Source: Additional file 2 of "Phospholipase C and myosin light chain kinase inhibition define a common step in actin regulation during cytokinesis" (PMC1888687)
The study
The authors film dividing crane-fly and Drosophila melanogaster spermatocytes in culture and add inhibitors of phospholipase C or myosin light chain kinase, or an alkylating agent, to test what these do to cytokinesis, actin and myosin.

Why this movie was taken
It is the untreated Drosophila example, for comparison with drug-treated cells. One primary spermatocyte from a third-instar testis (genotype not stated) is held in a fibrin clot, perfused with Insect Ringer's buffer and filmed through meiosis. Single panel, phase contrast, 100x oil objective, no fluorescent marker. According to the caption, mitochondria and parafusorial membranes appear dark and outline the spindle during meiosis. The printed clock (hr:min:s.ms) runs from 00:00:00.000 to 00:43:20.049; with about 260 distinct images, this is roughly 10 s per image (calculated, not stated). No scale bar is visible in the supplied frames.

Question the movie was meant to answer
How do the outline of an untreated cell and its dark internal structures change during meiotic division, and with what timing?

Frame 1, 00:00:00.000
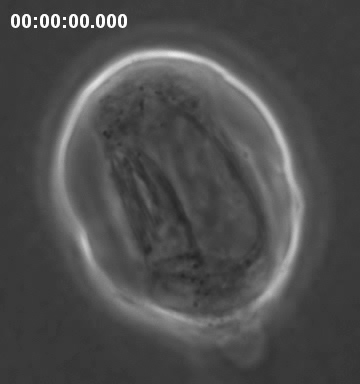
This primary spermatocyte must divide its chromosomes and then its cytoplasm. In Drosophila male meiosis, microtubules extend between two poles inside a spindle sheathed by layers of parafusorial membrane, with mitochondria aligned along the outside. These give the dark contrast here, so they report the spindle's shape, although microtubules, actin and myosin are unlabelled. From other work, anaphase spindle microtubules specify the equatorial cortex, where actin and myosin II build a contractile ring. Myosin light chain kinase can activate that myosin by phosphorylating its light chain, while phospholipase C cleaves PIP2, a lipid that influences calcium release and actin attachment to the membrane. The paper blocks these enzymes; this undisturbed cell sets the normal sequence and timing.

The cell has already entered division: dark strands run lengthwise and bow around a paler spindle region, while granular cytoplasm gathers at both ends. It is still one ovoid cell, with no deep furrow. Chromosomes are not clearly resolved, so metaphase and anaphase of meiosis I cannot be separated from this frame. Slight kinks on opposite flanks lie roughly across the spindle's middle and could be the first cortical tension, or simply surface irregularity; later frames must decide. The small bulge near one pole is probably a bleb.

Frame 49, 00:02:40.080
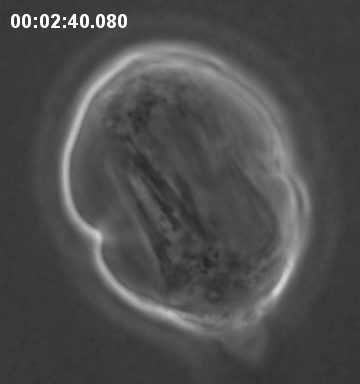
The cell has begun cytokinesis. The kink on one flank deepens steadily into a sharp notch, while a shallower fold forms on the opposite flank. A line joining them crosses the spindle's middle at about a right angle, so the kinks I left open at the start now read as the early furrow. This fits spindle microtubules directing contraction to the equatorial cortex, probably through Rho-activated actin and myosin II. It also suggests anaphase is under way or past, although the chromosomes remain unresolved.

The two sides look unequal, perhaps because ring tension or cortical resistance differs, but the doubled contour on the shallower side may partly be a different focal plane. Ingression is still early: the notch has moved in by less than a tenth of the cell's width. Mitochondria and parafusorial membranes still run lengthwise past the equator without being pinched, and clear cytoplasm separates them from the furrow. The cortex is therefore indenting before it reaches the spindle sheath.

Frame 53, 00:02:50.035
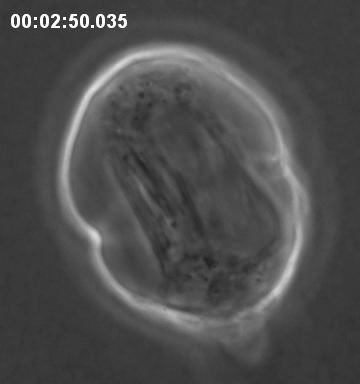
The furrow has not measurably advanced in these 10 seconds. The deeper notch keeps its position and depth, so ingression is slow on this timescale. The abrupt sharpening of polar granules and sheath strands together is best explained by a change of focus, not by organelles moving. The doubled contour on the shallower flank has largely merged into one edge, supporting my suspicion that much of it was focal. A shallow indentation remains there, so the furrow still looks unequal in this plane.

The new plane does show the anatomy better. On the shallower flank, the mitochondria and parafusorial membranes form a nearly continuous border between the polar regions, passing the equator without a pinch. Faint lines extend from the indentation into the clear cytoplasm outside that border. They are probably folded membrane of the furrow seen obliquely, though cortical strands are possible. Contraction still appears confined to the cortex, with the spindle sheath intact.

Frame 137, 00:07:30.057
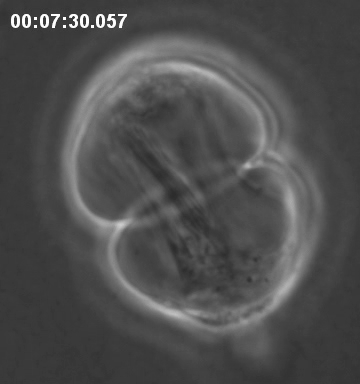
The contractile ring is now constricting the whole equator: the distance between the furrow tips has fallen by roughly a third in 4 min 40 s, and the two future daughters are rounding up. The initially deeper side advances slowly at first and deepens fastest between about 4 and 5.5 min; it seems to pause at about 6:10, but only because the focus changes there, and it then goes on ingressing. The shallower flank, first a crumpled fold, starts to move in after about 4.5 min and has caught up as a sharp cleft, so the early inequality looks more like staggered onset than one-sided contraction.

A faint, paired band now joins the tips and crosses over the spindle strands. It is probably the furrow's membrane above or below this focal plane, which supports my reading of the earlier faint lines as folded furrow membrane.

The sheath is no longer untouched. On both flanks its borders have shifted inward, and the mitochondria and parafusorial membranes gather toward a central bundle that still passes unbroken between the daughters. The closing ring probably compresses them around the midzone microtubules, although spindle remodelling could contribute.

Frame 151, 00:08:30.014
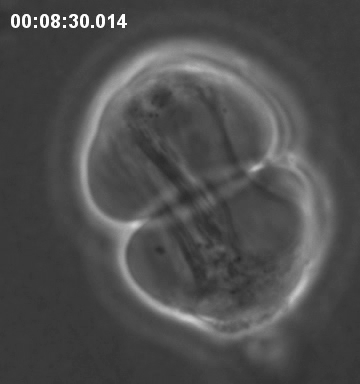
The ring is still closing or holding, but this minute does not show clear ingression. The gap between furrow tips is only slightly narrower, a difference smaller than the one refocusing makes, because different depths cut the ring at different widths. The same caution applies to my earlier figure of a one-third narrowing; the deepening itself is real.

The new plane refines my account of the sheath. One long, dark strand, probably mitochondria or parafusorial membrane, curves from near one pole to the inner edge of the later-starting cleft, bends there, and splays into the other daughter. The sheath has therefore not all joined the central bundle: its outer strands are drawn in at the equator, as expected if the ring presses on them from outside. The central strands still run between the daughters without a visible break, and the furrow's paired band crosses them, so the cytoplasm remains connected through a broad neck.

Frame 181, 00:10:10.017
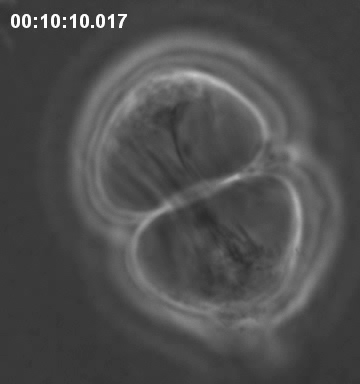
The focal plane has moved toward one face of the cell, so it now shows the furrow's surface more directly, and further closure of the ring can't be measured. The furrow tips look much closer, but both daughters' sharp outlines have also shrunk inside wide blurred contours, as expected from a section away from the cell's widest level. The ring is probably still closing, at an unknown rate.

The paired band has sharpened and narrowed into a ridge across the neck, strengthening my reading of it as furrow membrane above or below the earlier plane. In one daughter, mitochondria and parafusorial membranes fan from the neck toward the pole; one tapered strand flares at its polar end. It came into view gradually as focus changed, so it was probably there already. This fan fits a ring gathering the sheath at the equator while its ends stay spread. Strands lie on both sides of the ridge, but it obscures their continuity, so abscission can't be inferred.

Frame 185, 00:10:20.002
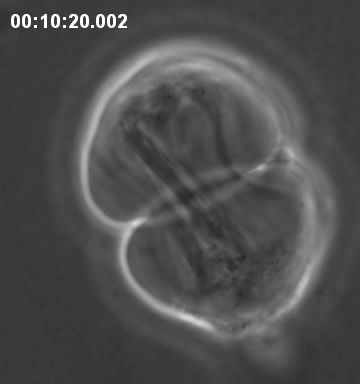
The daughters are still joined by a broad neck, and a thick bundle of mitochondria and parafusorial membranes now passes through it without a visible break. This settles the continuity that the ridge hid 10 seconds ago. The furrow tips appear farther apart again, but so much changes at once that refocusing toward a wider level of the cell explains it better than the ring relaxing. The closeness of the tips in the last frame was therefore mostly a matter of depth.

The bundle runs straight from near one pole and splits into finer strands beyond the equator, probably held along midzone microtubules. A separate outer strand arches from the polar granules to the inner edge of the later-starting cleft, so the ring has still not gathered the whole sheath into one bundle. The ridge has become a dark band with pale edges between the tips. It is probably the same furrow surface, with contrast reversed by focus, rather than newly assembled actin.

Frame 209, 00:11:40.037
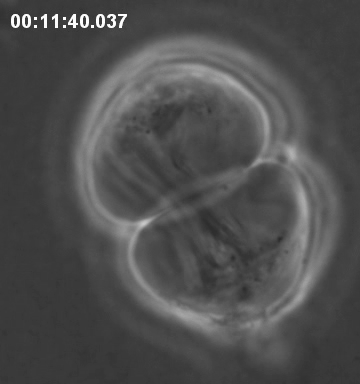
The daughters remain joined by a wide neck, and this interval gives no clear sign of abscission or of how fast the ring is closing. The furrow tips end slightly closer together, but the daughters' sharp outlines also withdraw inside blurred contours, so a steady focal drift away from the cell's widest level could account for much of that. The later-starting cleft now meets its two rounded daughter surfaces in a clean junction, which fits continued ingression but isn't proof of it.

The thick bundle of mitochondria and parafusorial membranes fades in one daughter, and the arched outer strand fades with it. Both dim gradually along much of their length, without a gap opening at the neck, so they probably left focus rather than being cut or disassembled. Finer strands still converge on the furrow. A dark mass near that daughter's pole sharpens over the same period; it is probably mitochondria and membranes at another depth, and the chromosomes remain unidentified.

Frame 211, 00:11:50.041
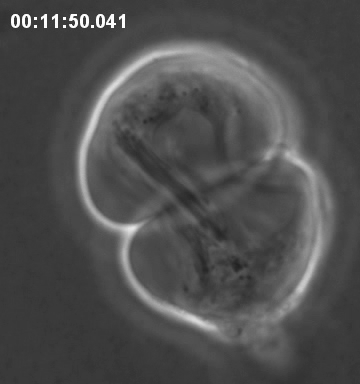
The two daughters are still joined by a broad cytoplasmic neck, and the thick bundle of mitochondria and parafusorial membranes runs through it without a visible break, probably held along midzone microtubules. Its return within 10 seconds, together with the arched outer strand leading toward the later-starting cleft, supports my view that both had only left focus. The furrow tips lie farther apart as the cell's outline sharpens at a wider level, so this is refocusing rather than the ring relaxing, and much of the apparent narrowing just before it was also a matter of depth.

In the daughter where the bundle had faded, a smooth, pale region lies between the bundle and the outer strand and tapers toward the polar granules. It is probably the organelle-poor interior of the half-spindle, still enclosed by its sheath; a re-forming nucleus is possible, but no complete envelope or chromosomes can be made out.

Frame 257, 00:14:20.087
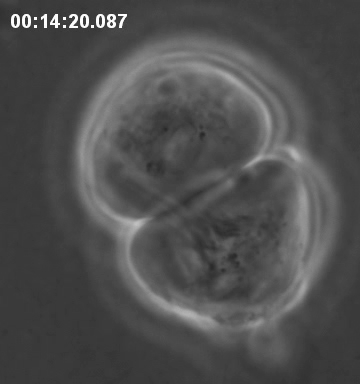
The daughters are probably still constricting, but these two and a half minutes don't give a rate. The gap between furrow tips falls by roughly 30%, far more than the daughters' own sharp outlines shrink. That would fit continued ingression, except that a section drifting toward one face of the cell also cuts a neck disproportionately narrow. A blurred outer contour remains near the later-starting cleft's former position, so focus explains at least part of it.

The thick bundle of mitochondria and parafusorial membranes fades over about a minute, along its length and without a gap opening, as in its earlier reversible fading; severing is not shown. The furrow's band again narrows to a ridge across the neck, as expected near its surface.

The pale domain persists beneath its cap of granules and then shrinks to a small patch, as a rounded volume would when sectioned toward its edge. It still could be half-spindle interior or a re-forming nucleus. In the other daughter, short tangled strands probably belong to the sheath's surface at this depth, though remodelling is possible.

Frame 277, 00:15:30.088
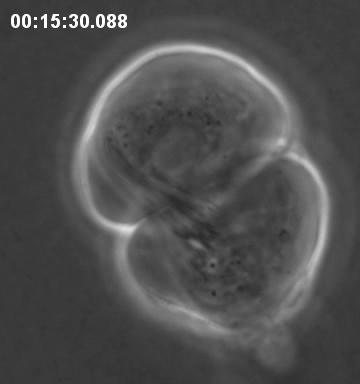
The daughters remain connected by a bundle of mitochondria and parafusorial membranes that passes through the neck without a visible break, so its fading by 14:20 was again loss of focus, not severing. It returns in steps as the cell's outline sharpens at a wider level. The outer furrow tips move apart with that refocusing, so this is not the ring relaxing, and part of the narrowing I reported was focal.

On the flank farther from the bundle, a pale furrow boundary now runs well inside the outer notch, toward the bundle. The ring may have closed most of the way there, pressing the daughters' membranes together, but a furrow surface seen obliquely could look similar.

In one daughter the pale domain now appears as a nearly round, smooth area bordered by granules, with the bundle passing beside it. Its shape and persistence make a re-forming nucleus more likely than half-spindle interior, as expected in telophase, although neither an envelope nor chromosomes is resolved.

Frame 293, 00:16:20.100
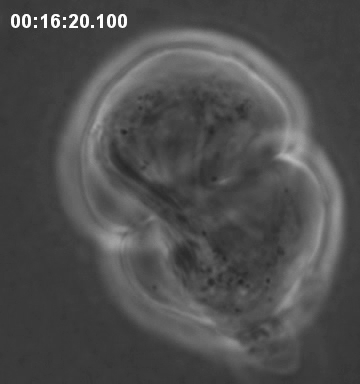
The daughters remain joined, with mitochondria and parafusorial membranes still passing between them. For 40 seconds the clefts hold their positions, so no ingression is measurable. Then everything changes within 10 seconds, which is a refocus, not a cell response.

The new depth shows a thick strand curving from near one pole, bending where it passes the inner fold of the nearby cleft, and reaching a dark mass in the other daughter. Its bend at the cleft fits the ring pressing sheath material inward around persisting midzone microtubules.

On the opposite flank, the long pale boundary is no longer continuous, but a short bright streak lies far inside the outer notch, close to where that boundary ended. It is probably the inner end of the furrow on this side. The gap from it to the inner fold of the opposite cleft is about a third of the cell's starting equatorial width, so the ring has probably closed much further than the outer notches suggest, with the daughters' surfaces pressed together between notch and tip.

The smooth, round area persisted while granules shifted around it, favouring a re-forming nucleus, then disappeared with the refocus. The polar bulge now appears to contain granules, suggesting a bleb filled with cytoplasm, though adherent cell material is possible.

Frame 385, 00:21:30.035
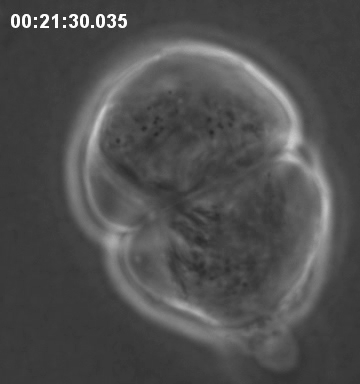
The ring is still closing, now visibly from inside the cell. From 16:20 to 18:30, at nearly steady focus, the furrow's inner end on the flank farther from the bundle advances toward the waist, and the gap between inner ends narrows from about a third to a quarter of the cell's starting equatorial width. From about 18:50, a boundary runs from that flank's outer cleft almost to the waist, and it stays visible while the focus drifts. The boundary is probably the daughters' membranes pressed together behind the advancing tip, although a furrow surface seen obliquely could contribute. The equator is thus drawn into an off-centre bridge, with the mitochondria and parafusorial membranes gathered into a narrow waist.

Beyond the waist, the dark mass in one daughter gives way to separate strands that fan toward its pole, as expected if persisting midzone microtubules hold the sheath together at the bridge while its ends spread apart. Focus contributes to this change, and to the bundle's paling in the other daughter at the end. The outer clefts barely move, so only the inner ends report closure. Strands still converge from both sides, so abscission isn't shown.

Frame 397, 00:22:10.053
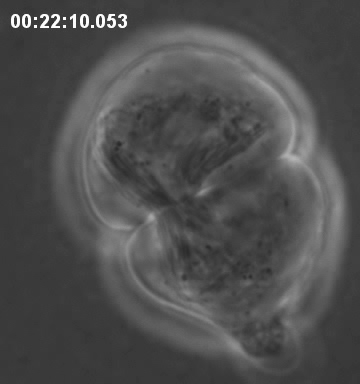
The ring has left the daughters joined by a narrow, off-centre bridge, and this depth shows both inner ends of the furrow best. Each ends in a bright point beside the waist, a little under a quarter of the cell's starting equatorial width apart, with mitochondria and parafusorial membranes passing between them. The boundary from the cleft farther from the bundle sharpens at its inner end and separates strand-rich cytoplasm from paler cytoplasm, strengthening the view that it is a partition between daughters. Two refocuses, at about 21:40 and within the last 10 seconds, bring up first one inner end and then the other, with little change between them. This is better visibility, not sudden closure; abscission isn't shown.

In one daughter, two bundles now diverge from the waist around a pale, rounded area, as expected if sheath material stays gathered at the bridge while flanking a re-forming nucleus, though no envelope is resolved. The polar bulge holds granules, and the daughter's outline runs into it, favouring a cytoplasm-filled bleb over adherent material.

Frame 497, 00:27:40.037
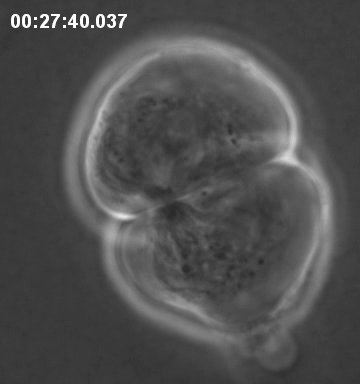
The ring narrows the bridge further at the start of this interval. From 22:10 to 23:40, with the focus nearly unchanged, both inner ends of the furrow move toward each other, and their gap falls from a little under a quarter to about a seventh of the cell's starting equatorial width. By 23:50 they meet as a thin boundary that splits the sheath at the waist into two dark masses. The boundary stays traceable for most of the remaining interval as the focus drifts, although dark material briefly bridges it near 25:10. It could be the furrow membranes nearly pressed together, but furrow surface just above or below a small opening would look similar, so full closure isn't shown. In Drosophila males, abscission does not take place and sister cells stay joined by ring canals 1-2 µm wide (PMC8870657).

The outer clefts scarcely move. In the daughter away from the bulge, the two thick bundles give way to loose, curving strands around a pale interior; this could be spindle microtubules releasing mitochondria and membranes, but focus contributes. In the bulge-bearing daughter, a smooth, rounded body with a thin, pale rim is clearest from about 24:30 to 26:10, probably a re-forming nucleus.

The polar bulge ends as a clear sphere with granules mostly at its neck. They fade as the focus drifts, so their withdrawal isn't shown.

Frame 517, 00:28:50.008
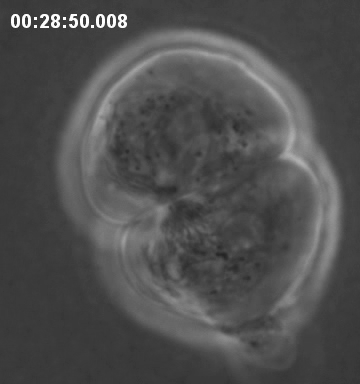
The ring appears to have left a small opening in the partition, with the daughters probably still joined through it. Until 28:30 the thin boundary crosses the waist. After the refocus by 28:50 it appears as two inner furrow ends with a narrow gap, and dark sheath material from both daughters meets there. This favours the alternative in my last note: the continuous line was probably furrow surface above or below the bridge. The gap is roughly a tenth of the cell's starting equatorial width, narrower than at 22:10 and at 23:40, but its depth differs from theirs, so no further closure rate follows. A maturing ring canal would fit, though its wall isn't resolved.

In the daughter bearing the bulge, the dark mass beside the waist opens into short strands fanning toward the pole, still visible after refocusing. Mitochondria and membranes may be loosening as midzone microtubules disassemble, but focus contributes.

Granules reappear in the polar bulge together with the refocus, as expected of a cytoplasm-filled bleb sampled at different depths.

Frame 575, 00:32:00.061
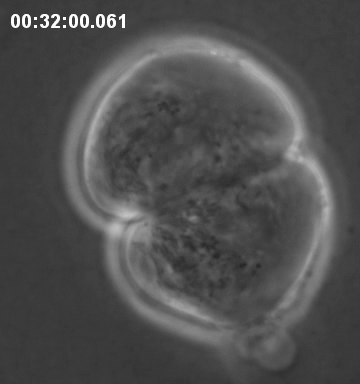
Both daughters are probably rebuilding nuclei, as expected in telophase. From 29:20 to 30:20 the daughter bearing the bulge shows a round, smooth body with a thin, pale rim, set among granules and sheath strands. Its sister shows a fainter round area. A similar rimmed body was visible in the same daughter before 26:10, and its return strengthens the case for a re-formed nuclear envelope, although chromosomes remain unresolved. Both bodies then fade as the focal plane moves, so they have not necessarily changed.

Until about 30:20, mitochondria and parafusorial membranes radiate from the waist into both daughters, which fits sheath material still held at a narrow bridge, probably by remaining midzone microtubules. By 32:00 that convergence has dissolved into short, scattered strands. Sheath release as microtubules disassemble could contribute, but the outline refocuses over the same period, so neither release nor abscission is shown. The outer clefts barely move, and the partition from the cleft farther from the bundle remains traceable, so the furrow is holding without regressing.

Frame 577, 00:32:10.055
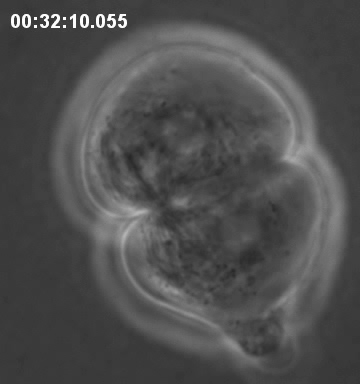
The two daughters are still holding sheath material together at a narrow, off-centre waist: mitochondria and parafusorial membranes again converge from both sides on a dark knot just inside the nearer cleft. They reappear within 10 seconds as the whole cell refocuses, so the scattering I described at 32:00 was mostly loss of focus, and wholesale release by disassembling microtubules isn't supported. Some midzone microtubules probably still hold the bundle, although a ring canal alone could keep it gathered.

A bright point lies across the knot from the tip of the nearer cleft, leaving a gap of roughly an eighth of the cell's width, much as at 28:50. This fits a constriction that has stalled or stabilised with a small opening, but neither a canal wall nor abscission is resolved.

A smooth, pale area returns in each daughter, flanked by strands or granules, consistent with re-forming nuclei. The polar bulge shows granules packed at its base beneath a clear dome, continuous with the daughter's outline, as expected of a cytoplasm-filled bleb.

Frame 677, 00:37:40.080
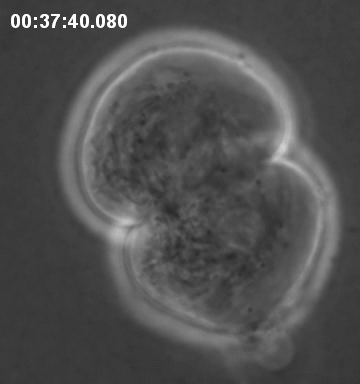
The daughter bearing the bulge has almost certainly re-formed a nucleus. Its smooth, pale area is a rounded body by 33:50 and keeps a thin, continuous rim to the end, while focus drifts and the surrounding strands change. This is stronger evidence for a nuclear envelope than the brief view near 30:00. In the sister, a round area is clearest at 33:00 and then fades, probably with depth.

The spindle sheath appears to be loosening. Long strands still converge on the waist until about 33:50, then mitochondria and membranes increasingly appear as short, tangled pieces around the nucleus, even when the cell's outline is sharp. Microtubule disassembly would explain this, though focus contributes. A dark knot persists at the waist, so the daughters probably stay linked there, perhaps through a maturing ring canal.

The nearer cleft ends slightly farther from the knot, probably because of depth, with no clear furrow regression. Granules gradually disappear from the polar bleb; withdrawal or focus could explain that.

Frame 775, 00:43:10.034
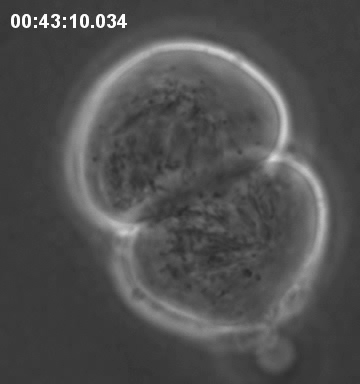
The two daughters now look like separate compartments whose furrow is holding: a band crosses from one outer cleft to the other by 40:20 and persists to the end, with mitochondria and membranes mostly banked on either side. It is probably the daughters' apposed membranes, partly seen as sloping furrow surface because the focal plane drifts. The outer clefts barely move, so there is no regression. The dark knot at the waist gives way to the band, but strands still meet there near 42:10, so a ring canal outside this plane remains possible and abscission isn't shown.

The sister probably has a nucleus too: a round, pale area ringed by mitochondria appears at 38:30 and again from 40:20 to 42:10. In the bulge-bearing daughter, the nucleus leaves view as long strands appear fanning from the waist. My account of a loosening sheath was therefore too general; some aligned material persists, perhaps on remaining microtubules. No second meiotic spindle has appeared.

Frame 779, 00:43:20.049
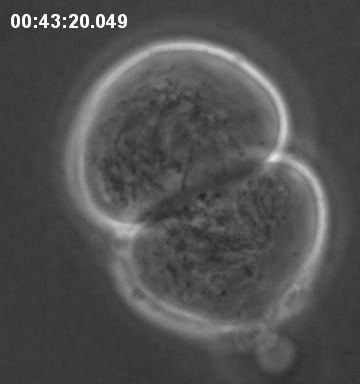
The two daughters are holding their division rather than advancing it: the outer clefts, daughter shapes and polar bleb don't measurably change in these last 10 seconds. The band between the clefts gains cleaner edges while nearby granules sharpen, so this is a small focal shift. It is a broad, tapered band, not a thin line, so I would now read it mainly as sloping furrow surface above or below the bridge, and less as apposed membranes seen edge-on.

In the sister, a thin strand becomes visible, running up to the band and ending at its edge. It is probably a mitochondrion or a remnant of the sheath, perhaps still held by microtubules, but its sudden appearance argues against new growth, and no continuation into the other daughter is visible.

This untreated cell therefore began furrowing within about three minutes of the start. Its off-centre bridge was down to about a third of the starting equatorial width at 16:20, a quarter by 18:30 and about a seventh by 23:40, and it kept its furrow without regression to the end. Abscission, a ring canal and a second division are not shown.

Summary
In dividing Drosophila spermatocytes, spindle microtubules direct an actin-myosin ring to the equator, while mitochondria and parafusorial membranes sheathe the spindle and are shared between daughters. Here only the sheath and cell outline are visible; ring and microtubules are inferred. At 00:00 the cell was an ovoid with a lengthwise sheath and slight equatorial kinks. By 02:40 one flank had a sharp notch, and by 07:30 both had deep clefts while the sheath was drawn inward. From about 10 to 16 min a bundle passed through the neck, repeatedly lost and recovered with focus. From 16:20 the furrow's inner ends were visible beside an off-centre bridge; the gap between them narrowed from a third of the starting equatorial width to a quarter by 18:30 and about a seventh by 23:40, and was still about an eighth at 32:10. Rounded areas, visible from 15:30, rimmed in one daughter near 25-26 min and steadily from 33:50, were probably re-forming nuclei. Sheath material later looked more tangled, partly through focus. The furrow didn't regress by 43:20.

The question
The movie answers this partly. The outline is clear: ovoid at 00:00, notched by 02:40, two-lobed by 07:30 to 10:10, then nearly unchanged to 43:20. The outline alone misleads, though, because the inner ends of the furrow went on closing until about 23:40, long after the outer clefts had stopped. The internal sequence is also visible: a sheath bowed around the spindle (00:00), a bundle through the neck (15:30), strands meeting at a narrow waist (22:10, 28:50), and scattered material on either side of a band (43:20). Focal changes prevent one continuous closure rate, but two stretches at nearly steady focus (16:20 to 18:30, 22:10 to 23:40) each show narrowing, by roughly a fifth and two fifths of the gap. When the sheath loosened stays unclear. Chromosomes aren't resolved, so anaphase onset isn't timed; completion, abscission and a ring canal aren't shown. One cell can't define normal variation.

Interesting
The bridge formed closer to one flank (16:20 to 28:50), although the outer clefts looked similarly deep. The sheath bundle or midzone may bias where the ring closes, or ingression may be uneven. A Drosophila cell recovering from ML-7 in the same study also kept its bundle near one flank while the opposite furrow came in farther. I'm moderately sure of the offset in these planes, unsure of its cause. Z-stacks with labelled myosin and tubulin, then displacing the bundle, would test this.

Probable nuclei appeared, but no second spindle formed by 43:20. That is expected: in imaged cysts the interval between the two meiotic divisions lasts 54 ± 8 min (PMC5957430), so the movie ends too early to show a delay in culture. I'm fairly sure of one nucleus. Labelled histone and lamin, filmed longer, would time its re-formation and the next division.

The polar bulge lasted throughout. Many blebs retract within minutes, so a weakly attached cortex or damage is possible. I'm fairly sure it persisted; granules came and went largely with focal depth, so their movement isn't shown. Membrane and actin labels, with comparison between cells, would test this.

